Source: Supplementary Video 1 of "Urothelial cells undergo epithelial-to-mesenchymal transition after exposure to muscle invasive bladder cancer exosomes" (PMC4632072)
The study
The authors collect exosomes (small secreted vesicles) from two muscle-invasive bladder cancer cell lines, T24 and UMUC3, add them to cultured primary urothelial cells, and compare these with cells given only phosphate-buffered saline (PBS).

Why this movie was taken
It is one of three live-imaging videos of cell motility. Primary urothelial cells were plated on collagen IV-coated chambered cover glass in medium with PBS or with T24 or UMUC3 exosomes, and left 1 h to attach before filming. The caption does not give the treatment; from the order in which conditions are listed this is probably the PBS control, but that is unsure. Single panel, grey-scale phase time-lapse, x20 objective, no fluorescent marker. One image every 2 min for about 6 h; the printed clock runs from 0 to 5 h 58 min. No scale bar.

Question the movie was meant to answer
How do the individual cells move and change shape over these hours, how far do they get from where they started, and how direct are their paths?

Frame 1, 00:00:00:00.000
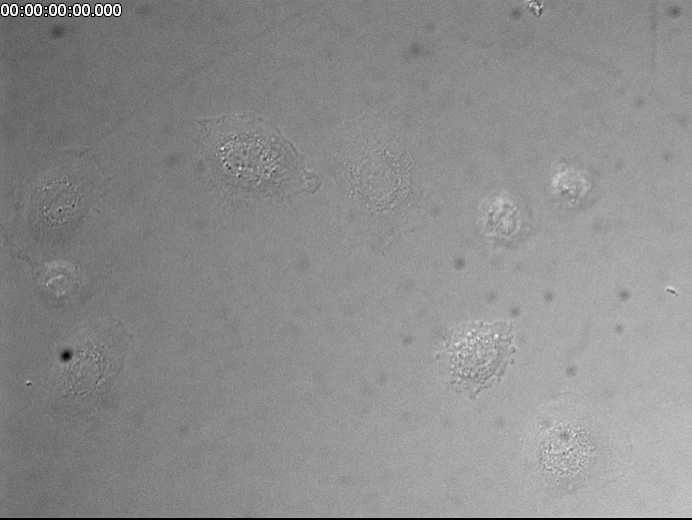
These are primary urothelial cells, the epithelial cells that line the bladder, isolated on collagen IV, a basement-membrane protein that they grip mainly through integrins. In intact urothelium, junctions hold such cells in place. A lone cell spreads and crawls instead: Arp2/3-driven actin assembly pushes out a thin lamellipodium, new adhesions anchor it, and myosin II pulls the body and rear along. Net travel requires one front to dominate, a polarity set by Rac and Rho signalling. The experiment asks whether cancer-cell exosomes alter this behaviour; this movie is probably the PBS baseline.

About an hour after plating, nine cells are attached but at different stages of spreading. Several have a granular, organelle-rich centre ringed by a very thin lamella, most evenly in the cell nearest the lower right, which suggests adhesion all round and no chosen front. Two neighbouring cells on the right, and a small one on the left, are still compact and thick, so they have probably spread least. The cell between the right-hand pair and the lower-right cell has a knobbly margin, consistent with blebs or small ruffles, where cortical contraction may be competing with protrusion. The large upper cell is elongated, with a blunt projection toward its faint, flat neighbour; whether that is a front or a tail, only movement will show.

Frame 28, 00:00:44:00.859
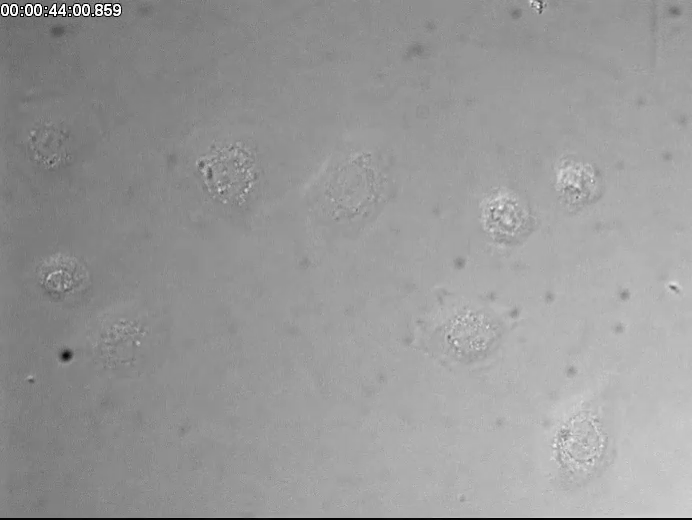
The spread cells have started to crawl while the compact ones stay put, so over these 44 minutes motility follows the degree of spreading. The uppermost cell on the left has carried its organelle-rich centre about one centre-width upward, the lower-left cell has crept toward the middle of the field, and the large upper cell and its faint neighbour have each shifted about half a centre-width leftward. These mixed directions, beside motionless compact cells, argue against stage drift or one shared cue.

The large upper cell loses its blunt projection early, rounds up, then extends a lamella on the opposite, lower-left side before its body shifts that way. The projection was therefore not a lasting front, and was probably a retracting tail. The knobbly cell trades its blebs for a smooth, thin lamella by about half an hour, consistent with Rac-driven protrusion overtaking cortical contraction, yet its protrusions keep changing side and it gains little ground. The lower-right cell now protrudes mainly toward the upper right. The three compact cells barely move, perhaps because their adhesion is still immature.

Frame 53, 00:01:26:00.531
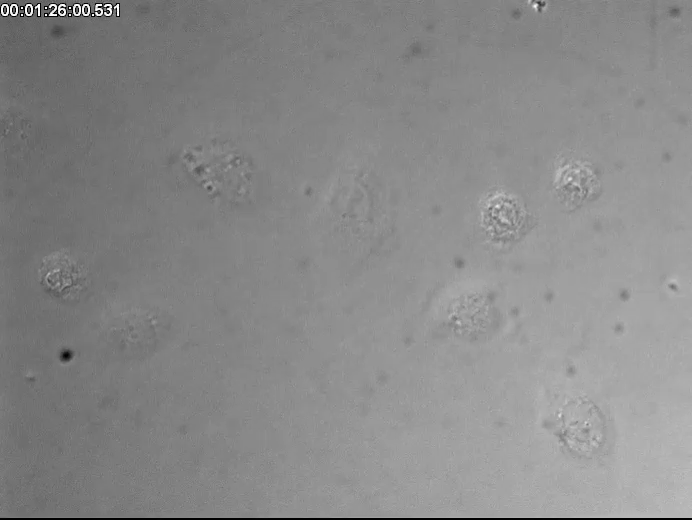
Front choice is now limiting travel: the spread cells protrude readily, but few keep one front long enough to go far. The once-knobbly cell shows this best. It holds a lamella almost all round at 58 minutes and a broad one below at 66, then retracts most of it by 72. A new lamella forms on its upper-left side by 78 and its centre shifts upward, probably as Rac activity rises at the new edge while RhoA and myosin pull in the old one.

The uppermost cell on the left is the most persistent, though it turns from upward to leftward and is now leaving the field. The lower-right cell creeps a fraction of its width upward, then loses much of that lamella. The large upper cell flattens and gains dark vesicles along its left side, possibly macropinosomes or vacuoles, with little net travel.

The three compact cells have still not moved, so a simple delay in adhesion looks less likely; they may be poorly adherent, damaged or more differentiated.

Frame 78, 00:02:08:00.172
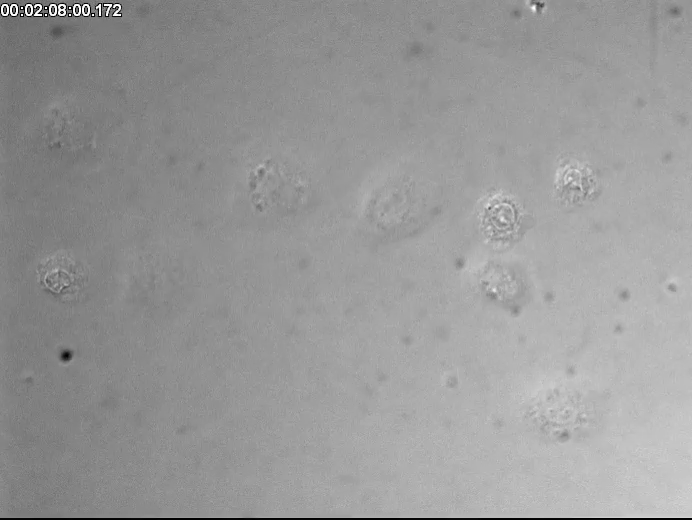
Polarity is now lasting long enough to produce real travel, but it still reverses. The large upper cell makes the steadiest run, moving nearly a body length toward its faint neighbour, mostly between 1 h 32 and 1 h 54. Its vesicles stay at the trailing side, which suggests a front-rear organisation held throughout. That neighbour also shifts the same way, keeping a gap, so contact is unlikely to be driving it.

The once-knobbly cell first contracts and narrows, then spreads again and travels mainly after 1 h 46, reaching the edge of a compact cell that does not respond. Contraction probably cleared competing protrusions before a new front took hold.

The uppermost left cell did not leave, as I had expected: it lingered at the field edge, then came back, mostly after 1 h 54, with a faint arc ahead of it that may be its lamella edge. Rac activity has probably switched sides. The lower-left cell climbs and flattens, while the lower-right cell creeps leftward. The three compact cells remain stationary.

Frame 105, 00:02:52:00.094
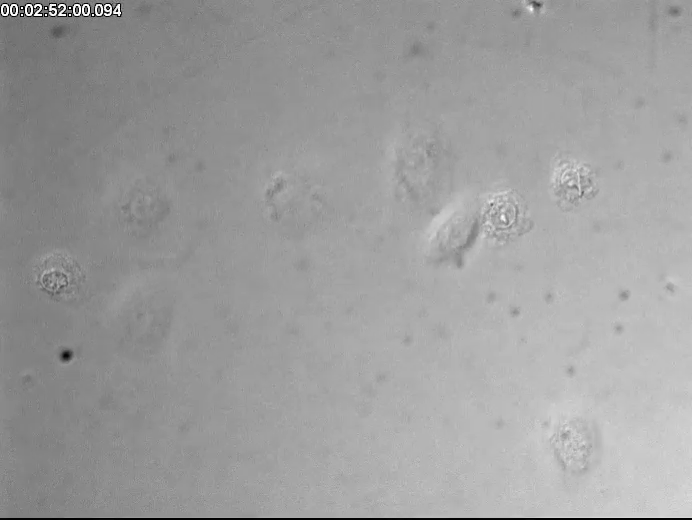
Several cells now repolarise and travel, but repeated turns make their paths longer than their net displacement. The uppermost left cell travels furthest: it follows a broad lamella inward until about 2 h 28, pauses, then swings downward after 2 h 38. The lower-left cell gives back its earlier climb by crawling downward.

The once-knobbly cell first backs away from the compact cell, as in contact inhibition of locomotion, but by 2 h 46 it has come back and touched it, so contact does not repel it lastingly. At 2 h 28 and again at 2 h 52 it is elongated across its path, with a thin lamella on one side and a dense opposite edge. That edge probably marks a thick, actomyosin-contracted rear, and after 2 h 28 the cell does move toward the lamella.

The faint neighbour also elongates, then shortens while shifting upward. The lower-right cell drifts downward and narrows, whereas the large upper cell nearly stalls despite keeping its vesicles on the same side. The compact cells still hold their places, even when touched.

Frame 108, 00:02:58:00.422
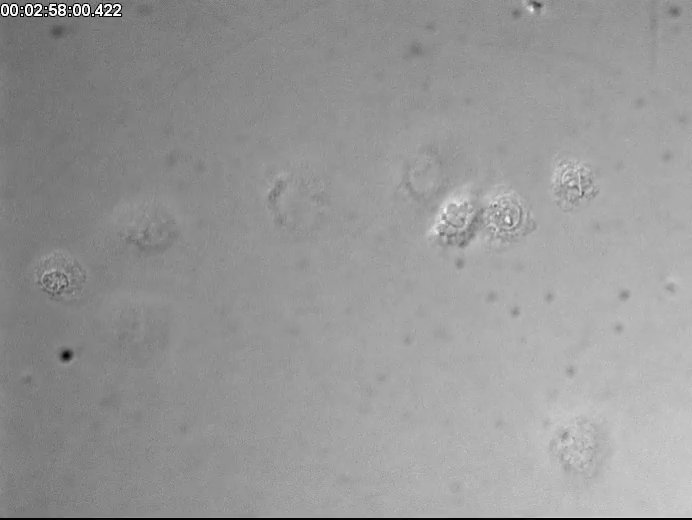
The once-knobbly cell has abruptly swapped crawling for blebbing, just as its advancing lamella closes on the faint neighbour. At 2 h 52 it is smooth, with a thin lamella facing the faint cell's lower margin and a dense rear beside its compact partner. The two margins nearly meet at 2 h 54, when the first scattered beads appear. The cell is studded with round blebs by 2 h 56 and shorter and thicker by 2 h 58, as its lower tail breaks into beads and withdraws. Probably RhoA-driven myosin contraction has raised cortical pressure, so membrane bulges out where it detaches from the cortex and protrusion collapses. Collision could be the trigger: colliding neural crest cells first collapse the protrusions facing the contact (PMC5988567). The faint neighbour's outline contracts over the same minutes, which fits, but true contact is not resolved. This cell recovered from a similar knobbly state early on, so a reversible switch is plausible; early apoptosis also fits, and renewed spreading would argue against it.

The compact partner shows no matching change. The uppermost left cell continues downward, the lower-left cell creeps the same way, the lower-right cell respreads, and the large upper cell largely stays put.

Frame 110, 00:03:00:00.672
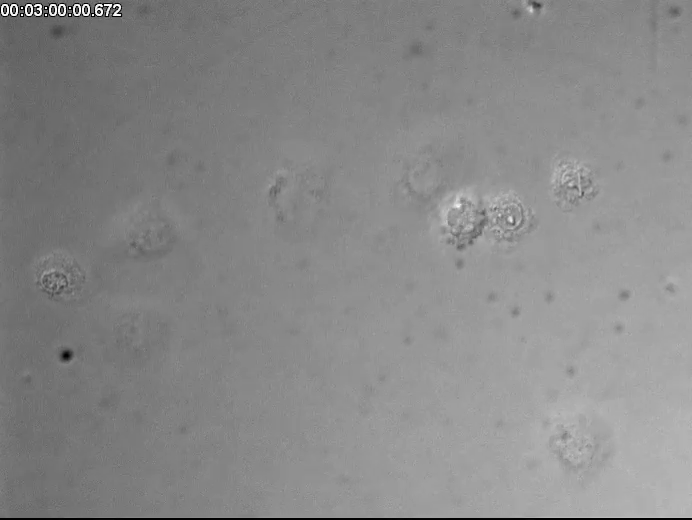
The once-knobbly cell is completing its collapse from a crawling shape into a rounded, blebbing one. Over these two minutes it draws in its pointed lower-left corner and shifts slightly toward its compact neighbour. Small blebs now crowd its lower and neighbour-facing margins. Losing the far-side attachment while cortical myosin keeps contracting would probably pull the body toward its remaining contacts, so this small shift looks like recoil rather than directed crawling. No lamella has reappeared, so a reversible contractile switch and early apoptosis both remain possible.

The lower-right cell does the opposite: its granular centre stays put while a smooth, thin lamella widens on its right, probably through renewed Arp2/3-driven protrusion that has not yet become travel. The other cells show little clear displacement.

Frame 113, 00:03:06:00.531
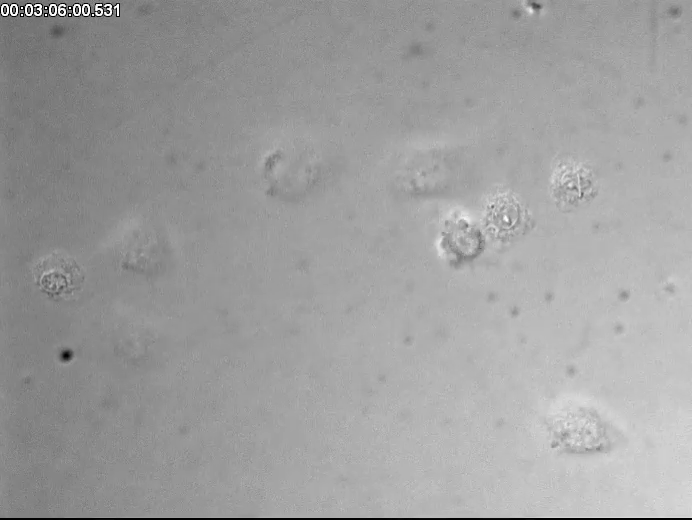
Several spread cells are reorganising into broad-fronted, tight-rear shapes within minutes. The lower-right cell abandons its right-hand lamella as its main front: dark, bleb-like beads appear around its margin by 3 h 04, then its lower edge becomes straight and dense while a thin lamella spreads above and the body edges upward. A brief rise in myosin contraction probably reset its polarity. The faint neighbour takes a similar form, elongated across a pale upper lamella with a straight lower edge, but gains little ground. The large upper cell moves upward with its vesicles on the upper left, so they no longer mark its rear.

The once-knobbly cell remains rounded and blebbing, so it has not recovered. Its centre still shifts downward by about a third of its width while it keeps touching its compact neighbour. With no lamella in view, slipping or rolling on weak adhesions as blebs come and go is more likely than directed crawling, though a thin front could be hidden. The two left-hand crawlers drift downward, against a shared drift; the compact cells stay put.

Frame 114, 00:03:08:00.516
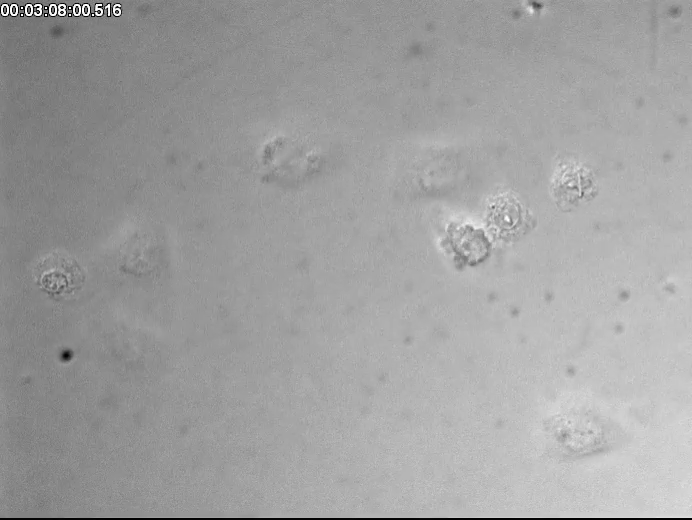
The once-knobbly cell is still contracting and blebbing, with no return to crawling. In two minutes its blebs change arrangement, standing out as larger lobes on its left and lower-left margins, while its body shifts slightly down and toward the compact neighbour. Blebs in other cells typically inflate and retract within a minute or two as membrane leaves the cortex and actomyosin reassembles beneath it, so this reshaping suggests an active cortex. It doesn't separate reversible contraction from early apoptosis. The neighbour again does not respond.

The lower-right cell is moving the other way: the bead-like bumps on its lower-left margin smooth out, and a thin skirt widens at its sides above an oblique, dense lower edge. This supports a brief contraction followed by renewed spreading. The large upper cell edges toward the upper left with its vesicles still on that side, and granules now stand out at its opposite end, though a slight focus change could contribute. The faint neighbour loses definition along its straight lower edge and gains little ground.

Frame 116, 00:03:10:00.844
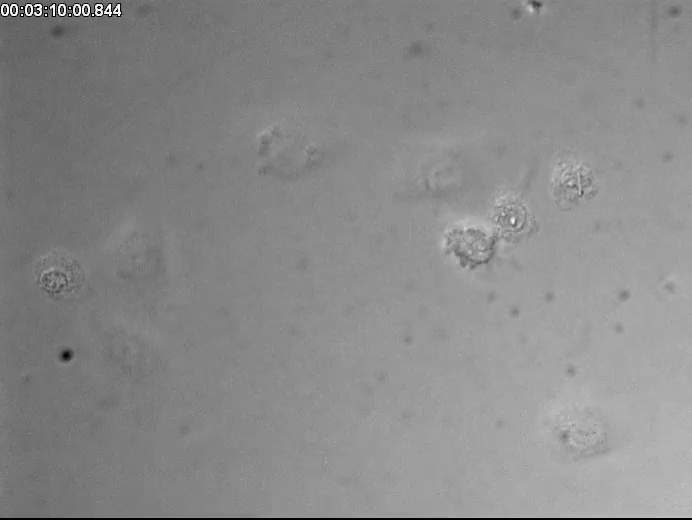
The compact neighbour of the blebbing cell has now moved: its centre and bright granule shift about a tenth of its width away, while the other compact cells hold still. This weakens my statement that it does not respond. The once-knobbly cell moves the same way, so it is probably pushing its partner through their contact. Active crawling by the neighbour is also possible, since a faint streak now runs up from its far side. That streak could be its own thin protrusion, but it could equally be the edge of the faint neighbour's lamella, which may reach this far.

The blebbing cell's large left-hand lobes have given way to smaller bumps around a broader, more granular body. That fits blebs being retracted and replaced by a working actomyosin cortex, but no clear lamella has returned, so its recovery remains undecided.

The large upper cell continues toward the upper left with its vesicles still leading. The lower-right cell keeps its dense lower edge but loses much of its right-hand skirt, so that respreading was short-lived, though lower contrast here may hide thin lamella.

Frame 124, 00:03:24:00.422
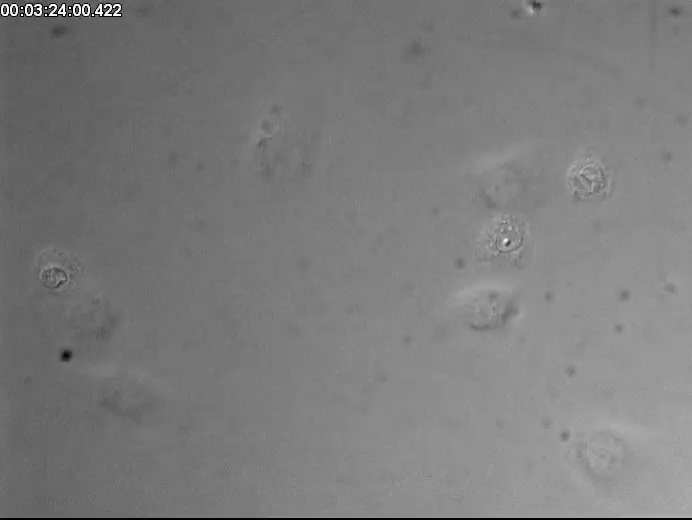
The once-knobbly cell has returned from blebbing to crawling, so early apoptosis is now unlikely and a reversible contractile switch fits best. Its blebs shrink by 3 h 12, it is a smooth, bright-rimmed sphere at 3 h 14, and a broad lamella spreads from about 3 h 16, probably as myosin tension falls and Rac-driven actin assembly resumes. It keeps shifting downward even while round, then leaves its compact neighbour.

That neighbour follows by about half its own width before stopping, while the faint cell crawls in behind it; traction or pushing could explain this, but so could active movement. After 3 h 20 the farther compact cell also shifts, by about a third of its width away from the approaching faint cell, and its internal bar reorients, so neither is immobile.

The two left-hand crawlers and the lower-right cell also travel downward, while the compact cell beside the left-hand pair stays put. Several bodies move away from their pale upper fan, so I was too quick to treat that side as the front; oblique shading may exaggerate it.

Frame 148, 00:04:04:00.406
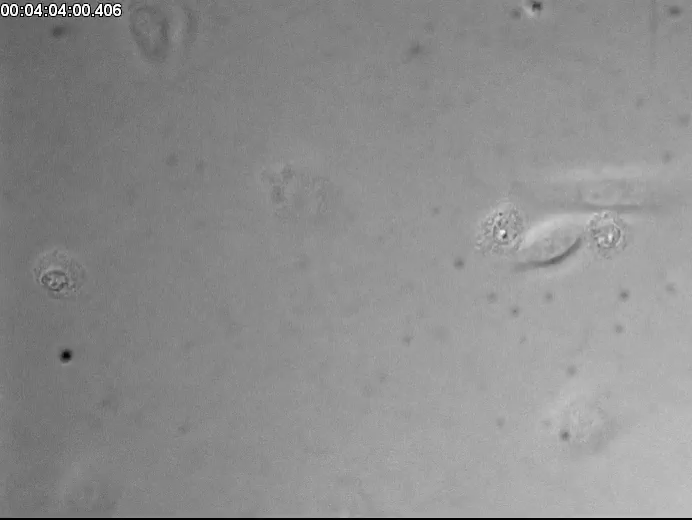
The once-knobbly cell now switches between crawling forms without stopping. It heads downward and curves sideways until about 3 h 38. It then rounds into a compact body by 3 h 44 but keeps moving, turning back upward to reach the farther compact cell by 3 h 58. By 4 h 04 it has flattened into a crescent wedged between both compact cells. Contraction probably cleared its old front before Rac-driven protrusion set the new one, and contact again fails to repel it.

The farther compact cell travels about its own width downward, mostly between 3 h 26 and 3 h 34, to lie level with the other compact cell, so my "stationary" label was wrong. The faint neighbour stretches above the pair and moves into the vacated place, and by 3 h 40 a thin edge, probably its lamella, shows beyond that compact cell. It may therefore have swept the compact cell along, though independent crawling remains possible. From 3 h 58 the same compact cell shifts sideways, away from the wedging cell, which looks like pushing.

The large upper cell reverses, leaving its vesicles trailing again. The lower-right cell wavers and beads from 3 h 50 to 3 h 54. The uppermost left crawler exits, the lower-left one nearly does, and a newcomer enters at the upper left and crawls inward persistently. The compact cell at the far left stays put.

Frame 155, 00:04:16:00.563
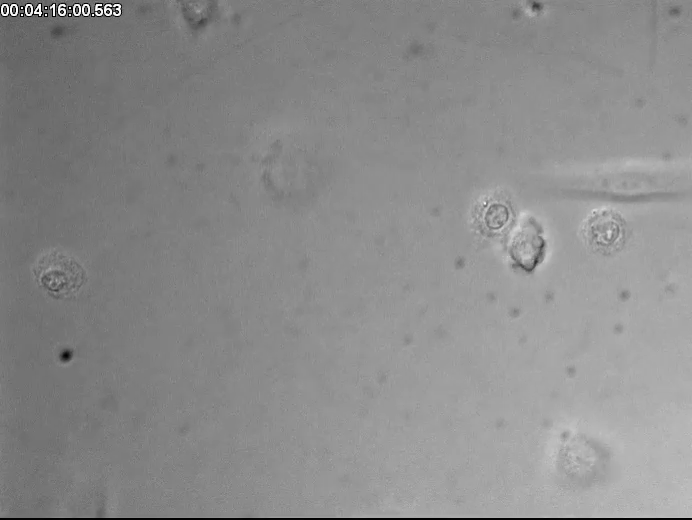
The once-knobbly cell has switched back from crawling to contractile blebbing. Beads break out along its right side by 4 h 06, it withdraws from the right-hand compact cell and is rounded by 4 h 08, and lobed blebs persist at 4 h 16. A new burst of RhoA-driven cortical tension is likely. Its last collapse also followed contact, so touching neighbours may help trigger contraction, although it first blebbed without evident contact.

It recoils toward the left-hand compact cell, which shifts away, mostly by 4 h 08. That partner's centre now shows a sharp, nucleus-like outline, with its bright granule at the edge, so it may have been pushed and rotated. Its right-hand counterpart stays put when released.

The lower-right cell ruffles or beads at 4 h 12, then smooths while moving downward, so its contraction is briefer. The large upper cell turns upward and left, and the faint neighbour slides rightward. The newcomer's inward run did not last: it turns right and up and is leaving, as is the lower-left crawler.

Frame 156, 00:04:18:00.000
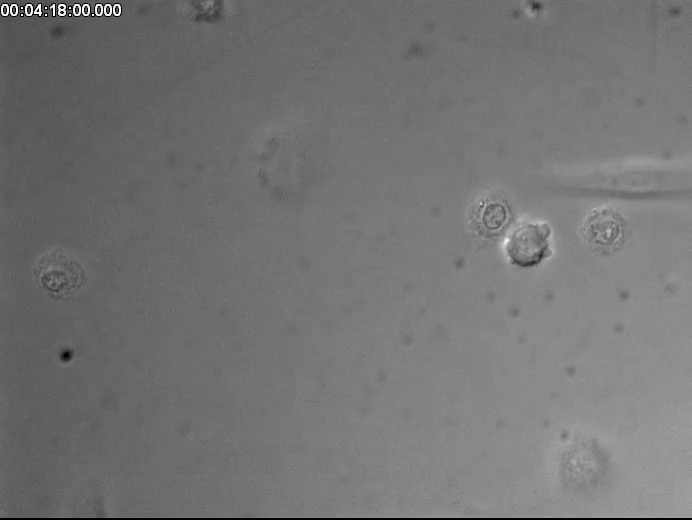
The once-knobbly cell is deepening its contraction into a fully rounded state. In two minutes it pulls in the narrow part beside the left-hand compact cell and turns from a tall, irregular body into a near-circle. Its sharper bright edge suggests a thicker cell. Separate round blebs now stand out on the side away from its partner, where cortical tension is probably forcing membrane off a weak or torn cortex. No lamella is visible. Its earlier recovery makes another reversible episode likely, though mitotic rounding or death cannot be excluded yet.

The left-hand compact cell keeps its place within a few hundredths of its width, so this change of shape neither pushes nor drags it measurably, although the two still lie close together.

The lower-right cell moves downward. The large upper cell continues up and left, its vesicle-lined margin leading again, and granules inside the faint neighbour slide rightward.

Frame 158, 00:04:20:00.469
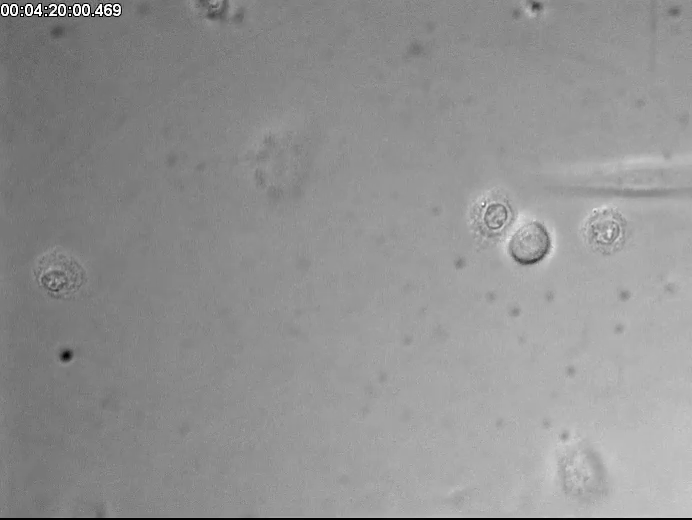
The once-knobbly cell has stopped blebbing and become a smooth, near-perfect sphere. Every bleb on the side away from its partner is gone within two minutes, leaving a sharp, dark margin with a bright rim. The blebs were probably drawn back as actin and myosin reassembled beneath their membrane, leaving a continuous cortex under fairly even tension. The body shows no obvious swelling, which argues against lytic death. After the previous collapse, smoothing came just before renewed spreading, so this could be the first step of recovery. No lamella has appeared, however, and a smooth sphere also fits mitotic rounding; a new lamella or a cleavage furrow would decide. The left-hand compact cell shows no clear further retreat.

The lower-right cell narrows, drawing its right flank into a straight, oblique edge, probably by local contraction, and edges slightly downward. The large upper cell's vesicles spread around its left and lower-left margin, with little travel. The newcomer continues rightward along the field edge.

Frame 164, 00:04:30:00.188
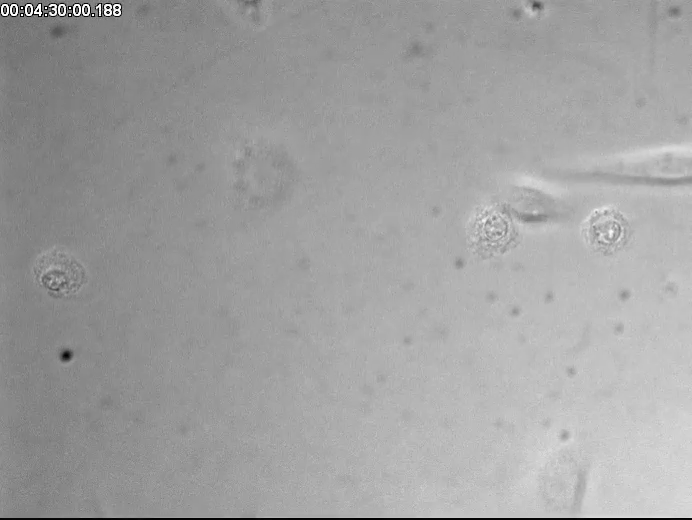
The once-knobbly cell has recovered and is crawling again, so its smooth sphere was the end of a reversible contractile episode rather than mitotic rounding or death. A small protrusion breaks its symmetry on the upper right by 4 h 22, a faint lamella spreads above by 4 h 24, and the body follows upward, flattening into a wedge by 4 h 30. Its dense edge trails throughout, consistent with myosin holding the rear while Rac-driven actin assembly builds a front on the opposite side.

As it passes over the left-hand compact cell's upper right shoulder, that cell shifts downward, mostly after 4 h 24, and loses its sharp nucleus-like outline. Opposite movements with contact suggest pushing, rolling or traction, though its own crawling remains possible. The right-hand compact cell stays put.

The lower-right cell moves left and down, away from its straight, dense right edge, which therefore acts as a rear. The large upper cell turns left and slightly downward with its vesicles leading, while the newcomer continues rightward.

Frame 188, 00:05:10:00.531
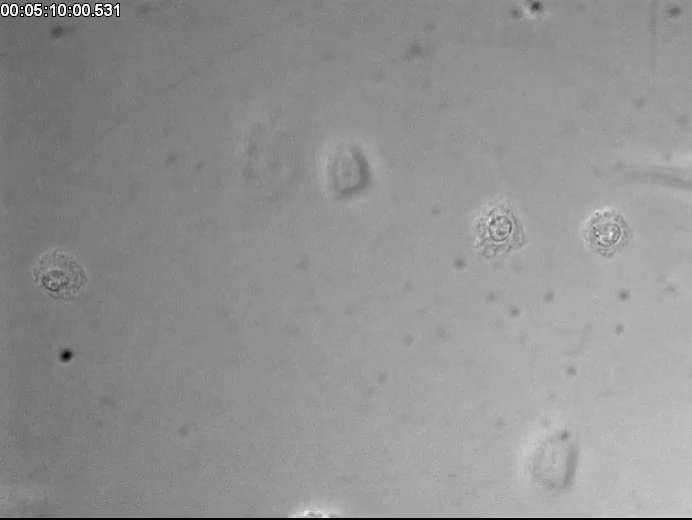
The once-knobbly cell now makes its longest, most direct run in these notes, and the run begins with a third contractile episode. At 4 h 38 it lies beaded against the left-hand compact cell's upper side. A separate patch of beads on its far left may mark the edge of an extended, nearly invisible lamella. By 4 h 44 it is smooth and pulling away. It then crosses several cell widths leftward toward the large upper cell, slowing only slightly. Its dense right edge mostly trails from 4 h 50, consistent with myosin holding the rear while actin drives the opposite front. This time the contraction passes without full rounding.

Once released, the compact cell shifts slightly back upward and then stays still, which favours contact forces over its own crawling.

The large upper cell becomes fainter, probably flatter, with little net travel. The lower-right cell drifts left, then climbs again. The faint neighbour is sliding out to the right, the newcomer leaves, and another cell appears at the bottom edge.

